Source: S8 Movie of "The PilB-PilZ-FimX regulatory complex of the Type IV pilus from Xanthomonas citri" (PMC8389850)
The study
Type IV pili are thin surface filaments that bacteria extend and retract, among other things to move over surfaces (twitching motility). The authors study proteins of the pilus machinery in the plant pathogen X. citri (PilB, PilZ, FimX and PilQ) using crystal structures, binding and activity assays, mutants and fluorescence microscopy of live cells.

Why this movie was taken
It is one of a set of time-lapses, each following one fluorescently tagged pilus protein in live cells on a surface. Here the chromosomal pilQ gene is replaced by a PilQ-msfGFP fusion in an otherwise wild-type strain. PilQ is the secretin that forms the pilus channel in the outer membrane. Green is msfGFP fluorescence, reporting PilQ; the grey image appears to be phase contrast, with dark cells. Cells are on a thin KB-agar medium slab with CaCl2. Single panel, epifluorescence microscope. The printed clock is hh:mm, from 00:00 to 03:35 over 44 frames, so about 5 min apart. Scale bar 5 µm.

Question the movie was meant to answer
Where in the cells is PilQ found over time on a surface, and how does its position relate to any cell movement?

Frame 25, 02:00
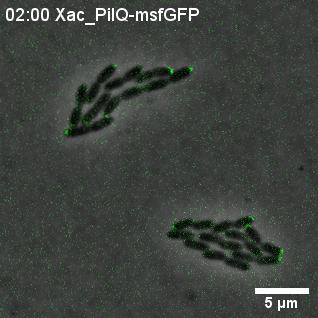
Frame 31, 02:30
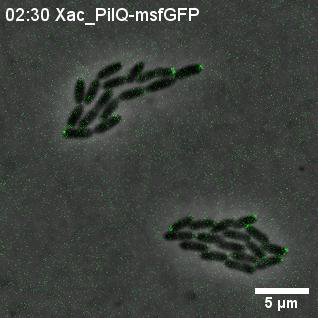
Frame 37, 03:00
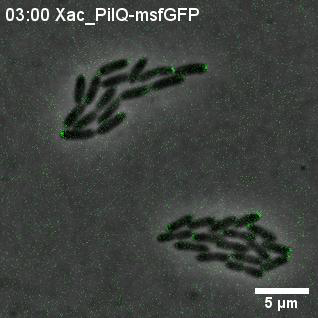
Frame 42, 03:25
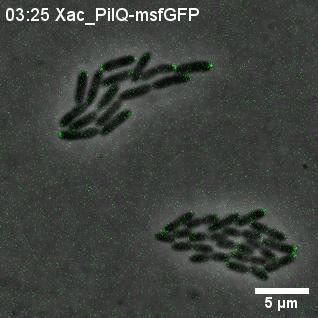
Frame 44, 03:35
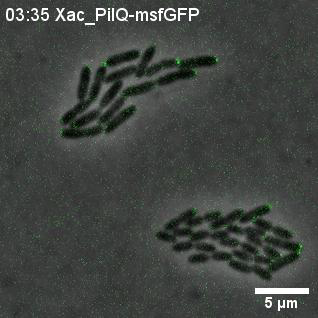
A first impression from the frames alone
A division site with no PilQ focus at first gains one more than an hour later. This rod pinches around 01:55-02:05 with no clear focus at its waist. A weak signal appears where the daughters' ends meet at about 03:00-03:10, and it becomes one of the clearer foci in the group by 03:15-03:35. The notes say new poles build PilQ slowly, if at all, and do not mention this site. The delay suggests that secretin is assembled at the new pole well after separation, close to a full cell cycle here. That is closer to the slow post-cytokinesis filling cited for Myxococcus than to the septal recruitment cited for Pseudomonas. PilQ from a neighbouring pole, or two weak poles overlapping, could also explain it.

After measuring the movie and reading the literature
One new cell end gains pilus channels late
At one of six Xanthomonas division sites followed, the facing new cell ends showed no clear spot of the pilus-channel protein PilQ until about an hour after the cell pinched; the other five never gained a comparable spot.

PilQ forms the outer-membrane pore of the type IV pilus. The question was whether one division site, dark when the cell divided, later gained a PilQ focus.

It did, but at 1 of 6 division sites tracked. The result against generality comes first: the other five gain no comparable focus through the same window. At one of them signal was present around its division and then fell. The pole from the preceding division of the same lineage gained signal within about half an hour. So an hour's delay is not the rule here.

At the site itself, the upper-left rod pinches at about 01:45-02:00. From 01:55 to 02:50 the junction's green excess averages 6.1, near off-cell background. It begins to rise at 02:55 and averages 25.7 from 03:00 to 03:35, with a dip at 03:05. The rise survives changes in tracking slack, omission of the last two frames, and scaling to the group median. An old-pole control is flat. About 1% of points moved with the group rise as much, and the site was chosen by eye.

'No focus at first' needs a caveat. The movie compresses colour heavily. Artificial foci of about the final strength would show in most frames from 28 onward, but weaker ones could be missed. The safe statement is a several-fold rise about an hour after the pinch.

The owner of the focus is unresolved. Its centroid is nearer the upper daughter's tip in four of seven frames tested, nearer the lower daughter's in one, and undecided in two. The daughters bend into a V, so geometry may contribute. New synthesis, redistribution and secretin assembly cannot be told apart. A lower-group pole also strengthens late, but it meets another pole and then fades, so I do not count it.

The source paper reports mostly one-pole PilQ on surfaces, more two-pole PilQ from liquid, and bright leading poles; in what I read it does not address division or pole age. Its stills of this field stop at 01:00. In Myxococcus, clusters become visible on average 20 min after cytokinesis and grow over 60-90 min. In Pseudomonas, PilQ goes to future division sites. Site A resembles the former; weak septal placement is not excluded, so the choice between models stays open.

What remains is one real event of a known kind in another species. Raw fluorescence over many lineages would settle it.

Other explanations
1. Present from division but under the display and compression floor, growing gradually. ~0.22. For: amplitude-40 foci are barely separable. Against: a focus of the final strength would show in most of frames 28-35, so some real rise remains.
2. Geometry or focus: daughters bend into a V and their tips slide, bringing a pole-side focus into view or stacking two weak poles. ~0.17. For: the peak lies between both tips and its owner changes from frame to frame; brightness and position change in frames 43-44. Against: the ends also touch in frames 24-35 without signal; the rise starts at 36-37; the old-pole control is flat.
3. Another cell's pole. ~0.03. Against: the next nearest end is ~10 px (~0.9 µm) away by eye and the peak follows the junction.
4. Compression or noise. ~0.03. For: the site was picked by eye and about 1% of null tracks rise as much. Against: eight raised frames in a row, no block boundary crossed at onset, background far below.

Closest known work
PMC10653833 (opened), Myxococcus xanthus PilQ-sfGFP, the nearest: faint mid-cell cluster before division in ~20% of cells; clusters reliably visible on average 20 min after cytokinesis (196 daughters); new-pole signal rises mostly over 60-90 min. Same: most PilQ arrives at the new pole after separation. Differs: species, and a bipolar outcome there. Left as new: one X. citri site with first clear signal ~60-75 min after the waist, and five that stay weak.
PMC5285504 (opened), Pseudomonas aeruginosa: PilQ and PilMNOP go to future division sites through PilQ AMIN domains. Differs: no visible septal focus at site A, though the detection floor cannot exclude weak recruitment, and site H has signal near its division.
PMC8389850 (source, opened): unipolarity on a surface, no lineage timing.
Xanthomonas searches returned no study of PilQ timing at division, judging by titles and openings.

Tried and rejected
Looked first at the lower-left junctions, the wrong site. Tested global brightening or bleaching (old-pole control flat; group-median normalised), block crossing, junction-placement error and a neighbour's pole; none explains the rise. Tested whether late filling is general: it is not (5 of 6 against). Tested ownership: undecided. Counted late foci in the lower group by eye: one candidate, confounded, not counted; lineages there are too crowded for full tracking. Dropped from the first version: any wording that the delay is a rule.

